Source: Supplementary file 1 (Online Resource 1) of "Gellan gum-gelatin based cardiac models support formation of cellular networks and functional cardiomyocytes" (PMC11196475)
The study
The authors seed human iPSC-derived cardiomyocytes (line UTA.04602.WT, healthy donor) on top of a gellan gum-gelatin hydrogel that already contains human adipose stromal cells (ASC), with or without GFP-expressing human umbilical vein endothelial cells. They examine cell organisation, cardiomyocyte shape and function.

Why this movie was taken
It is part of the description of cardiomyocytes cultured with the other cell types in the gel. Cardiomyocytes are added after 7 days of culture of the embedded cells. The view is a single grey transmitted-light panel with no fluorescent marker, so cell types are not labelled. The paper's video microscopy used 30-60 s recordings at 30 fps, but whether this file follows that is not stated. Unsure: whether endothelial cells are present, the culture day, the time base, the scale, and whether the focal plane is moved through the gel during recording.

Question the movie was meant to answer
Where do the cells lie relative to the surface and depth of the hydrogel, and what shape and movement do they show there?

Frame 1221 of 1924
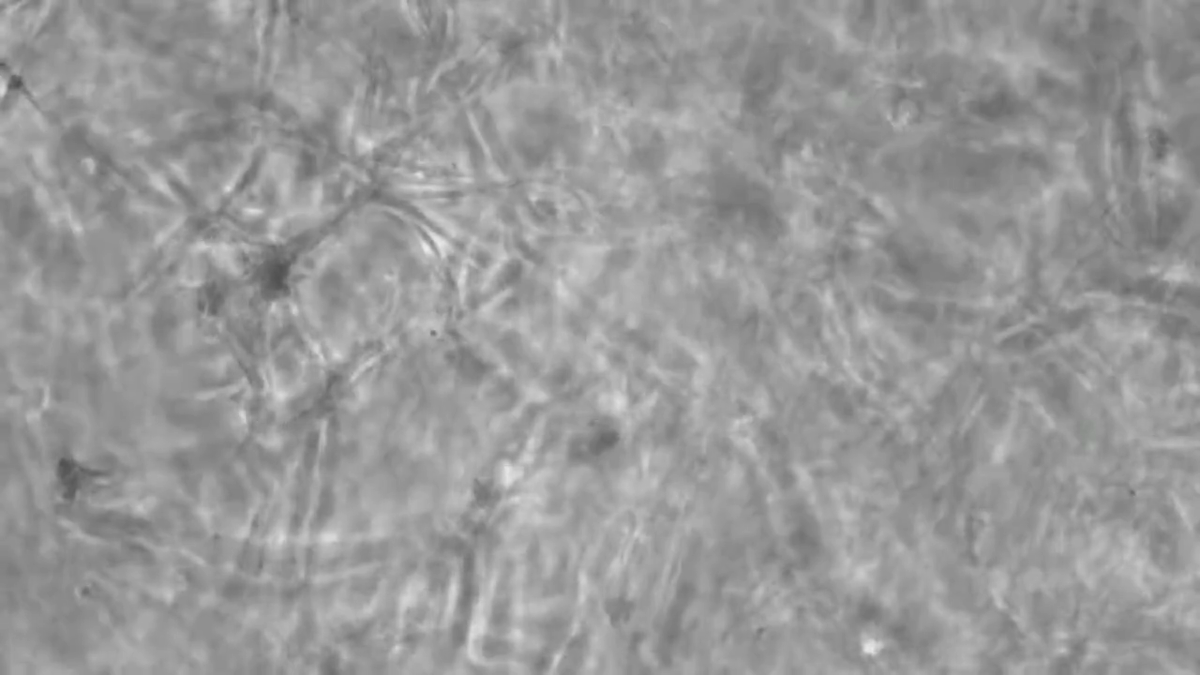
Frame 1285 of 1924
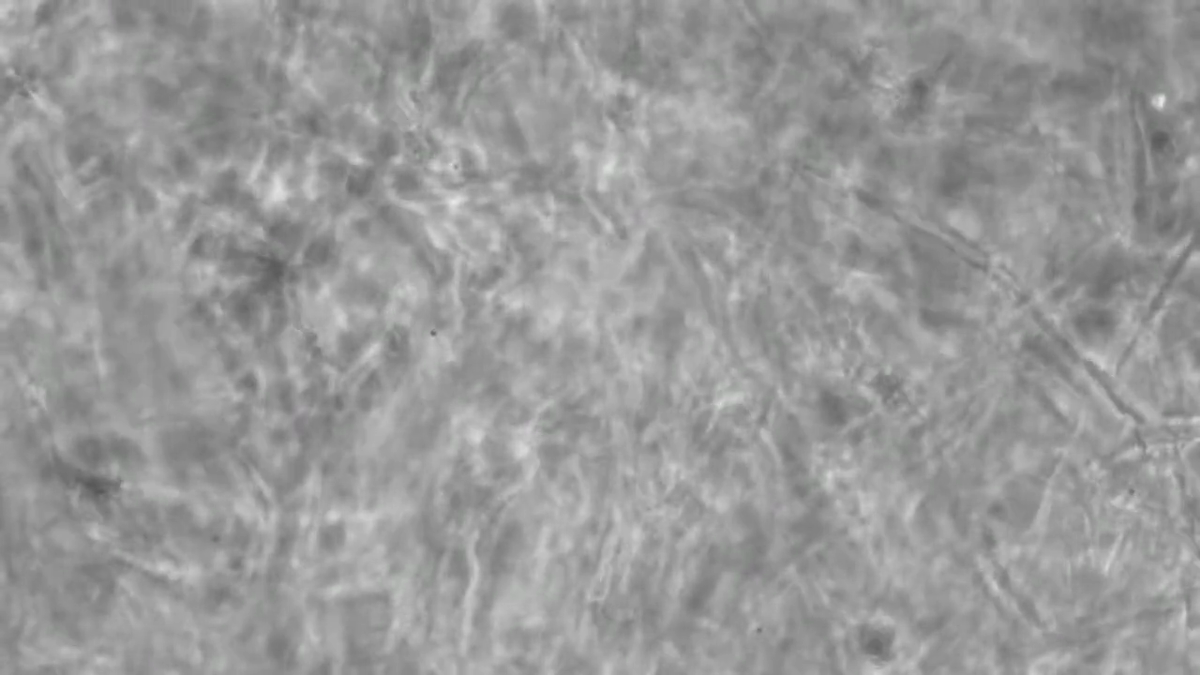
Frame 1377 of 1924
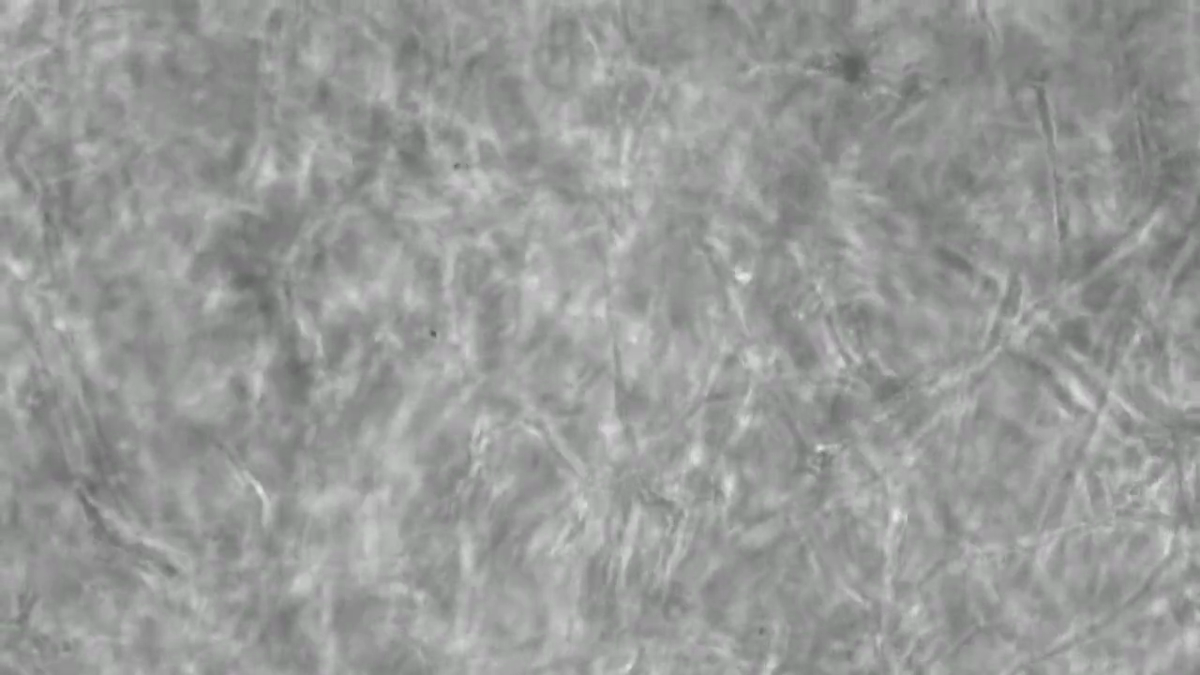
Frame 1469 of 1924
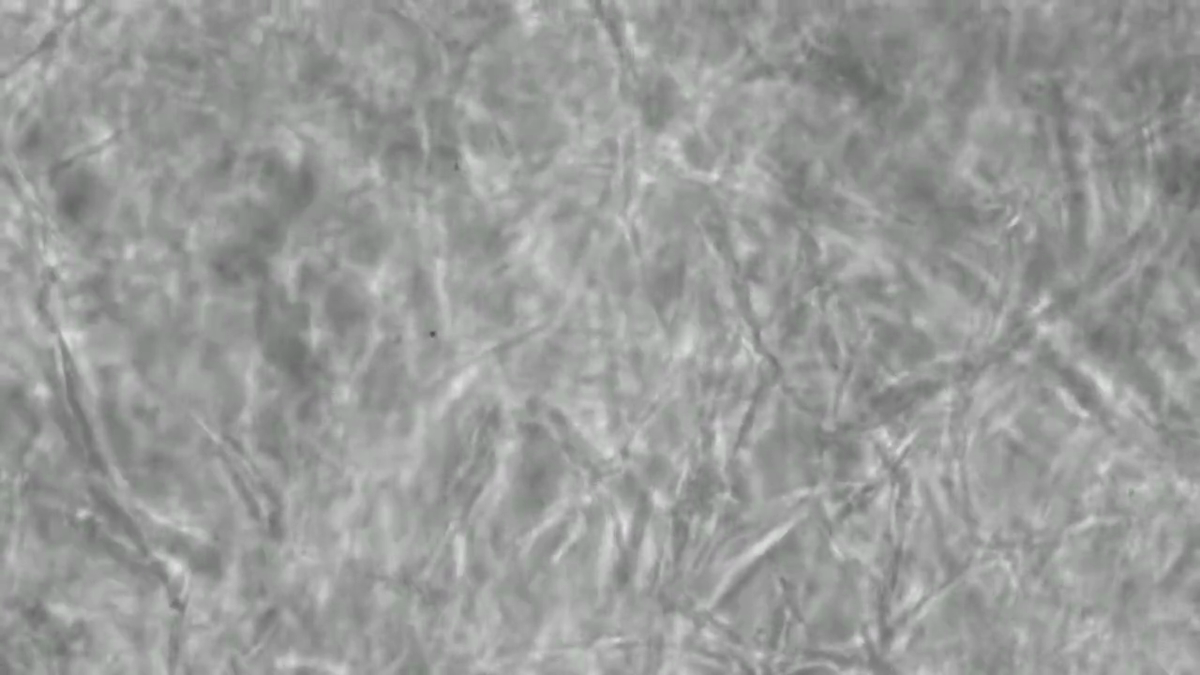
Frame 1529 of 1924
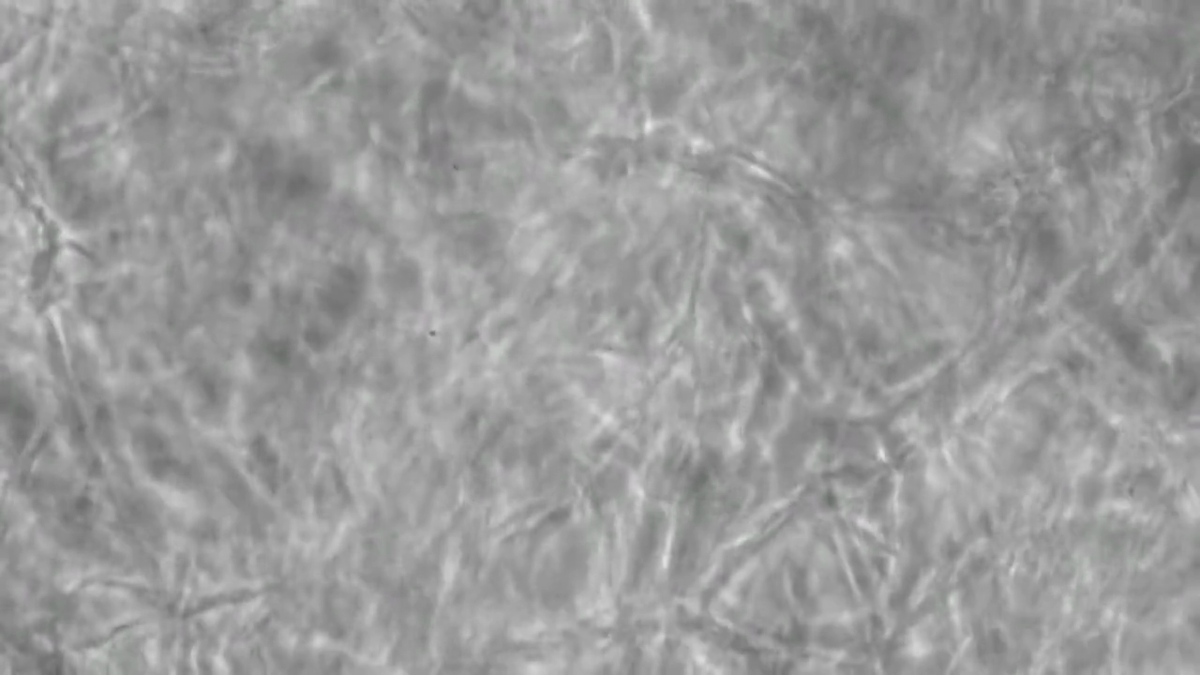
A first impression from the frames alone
The early weak beat and the later long pause may be the same event: a premature impulse that resets the pacemaker, once with a visible contraction and once without. Measured in the earlier notes: pulls peak near 1237, about 1265 (early, roughly half-sized) and 1309, so the early beat and the next one together span about 72 frames. The next beat comes at the ordinary spacing (about 44 frames) after the early one, so there is no full compensatory pause and the rhythm seems reset. The later pause runs from about 1449 to about 1521, also about 72 frames by peaks. It is well short of two cycles (about 88), so one simply blocked beat fits poorly. Known: a premature impulse can reset a spontaneous pacemaker, and may give little contraction while the sarcoplasmic reticulum is still recovering. Inference: the pause could hide an early impulse near frames 1473 to 1477 that reset the pacemaker without moving the tissue visibly. With two events and a 4-frame sampling step, the match may be chance.

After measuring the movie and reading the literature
Early beat and long pause, no hidden impulse
In one film of human stem-cell heart tissue in a gel, one beat comes early and, four beats later, one gap is half as long again as usual, but no hidden contraction could be detected in that gap, so nothing measured shows that the two are the same event.

The decisive test, voltage or calcium recorded during the pause, cannot be run on this movie, and the pairing rests on one early beat and one pause in 42 intervals. What follows is mechanical evidence only.

The tissue beats as one sheet while the observer turns the focus. Optical flow recovers 43 contractions; 39 ordinary intervals average 44.2 frames. Three of 42 depart: 53.8, 23.4 and 68.1.

The early beat is probably real. It follows by 23.4 frames; the next comes 49.2 later. It moves 97% of 477 measurable blocks in the pattern of an ordinary beat. It was not half-sized: its stroke was 0.66-0.74 of its neighbours, and it began before the previous pull had fully relaxed. Lost frames could mimic this: the companion movie contains such a jump, and here the unrelaxed remainder plus the visible stroke add up to one full beat. Against that, the image changes no more across the turning point than at an ordinary onset, and codec-aligned comparisons show no excess focus drift. I leave about 10% for lost frames. The return is shorter than compensatory, as expected after a reset, but that is one event and proves nothing about the pacemaker.

The pause lasts 68.1 frames, not 72, with no frozen segment. The first reader's own test was a shoulder near 1473-1477. None was detected: the matched filter gives 1% of a beat, inside the control range (up to 5%), and recovers an injected 10%. Later, the field moves at most 1.4% of a beat per step. Two results are less clean: relaxation after 1448 is slightly slow throughout (z up to 2.0), and single blocks reach 17-27% in isolated steps without a control, so a small local contraction is not excluded. A hidden impulse would have to be nearly silent at a coupling within a few frames of one that gave about 70% contraction. The matching durations are weak evidence, since most long intervals can be split that way.

In the calcium movie of a 3D monoculture, 1 of 23 intervals is also about 1.5 cycles, with no visible calcium transient. That is another culture type and cannot settle the cause here.

The passages, two figures and supplement text I read report neither event. Phase resetting in human iPSC-cardiomyocyte spheroids has been measured, and abnormal rhythm is reported in 8% of control cells in a study including this line. I read this as ordinary irregular beating; the causes are untested.

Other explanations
(1) Reader's hypothesis: a concealed early impulse reset the pacemaker in the pause. About 8%. For: 68.1 minus a normal cycle (44-49) puts it 19-24 frames after 1448, near the visible 23.4 coupling. Against: that visible beat pulled at 66-74%, the pause shows under about 5%; and almost any interval between 1.3 and 2 cycles splits into coupling plus one cycle. (2) Early subthreshold depolarisation delaying the next beat: about 15%, one version inside the best explanation. For: early stimuli have negligible effect or lengthen the cycle in hiPSC-CM spheroids (PMC12900431). No direct trace here. (3) Lost frames faking the early beat: about 10%. For: MOESM2 has such a jump; the unrelaxed remainder (about 1.15) plus the visible stroke (3.15) equals a full beat (about 4.3); in step 1253-1257 horizontal flow still relaxes (+0.17) while vertical contracts (-0.67). Against: that step changes the image by 2.04, like an ordinary onset (2.09), whereas the MOESM2 jump was that movie's spike; codec-aligned 12-frame correlation across it (1249 to 1261) is 0.86, neighbours 0.84-0.90, while 36-frame separations there give 0.58-0.61. The 0.986 correlation at 1253-1257 is weaker evidence because it lies within one codec group. No lost-frame positive control exists in this movie. (4) Local or out-of-plane beat in the pause: about 5%; not excluded at block level. (5) Repeated frames faking the pause: no frozen segment and drift continues; unlikely. (6) Stage or focus handling as the early beat: unlikely, pattern correlation 0.73 with a beat and ordinary relaxation. (7) One dropped beat (88): 68.1 fits poorly.

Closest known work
PMC12900431 (opened in part), nearest: phase-response curves of hiPSC-CM spheroids; late stimuli trigger early beats, early ones have little effect or prolong the cycle. Same: reset of human iPSC-cardiomyocyte rhythm and delay without a triggered beat. Differs: imposed stimuli, voltage dye, no gel or motion. PMC3433449 (opened in part): controls include UTA.04602.WT; 8% of control cells abnormal (irregular rhythm and/or varying amplitude). Differs: dissociated cells, no reset analysis. PMC6403385 (opened in part): inter-beat intervals of hiPSC-CM aggregates, ectopic beats filtered out. PMC6773847 (opened in part): beat rate variability on electrode arrays. PMC3984432 (search result only, not opened). Left as new: only that one early beat and one pause occur in this gel movie; no new mechanism.

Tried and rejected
Frame-loss and frame-repeat tests. Shoulder search with injections and leave-one-out controls: its highest control scored 0.051, above the pause, and injections of 0.03-0.05 into a control beat returned only 0.006-0.025. Block search in the pause without per-block controls: inconclusive for small patches. Registration to fixed diastolic frames: unusable over long lags because focus moves. Automatic peak-picking in MOESM3 missed small peaks. First flow runs crashed for memory and were redone. Potentiation after the early beat could not be judged because beat size changes with focal depth.

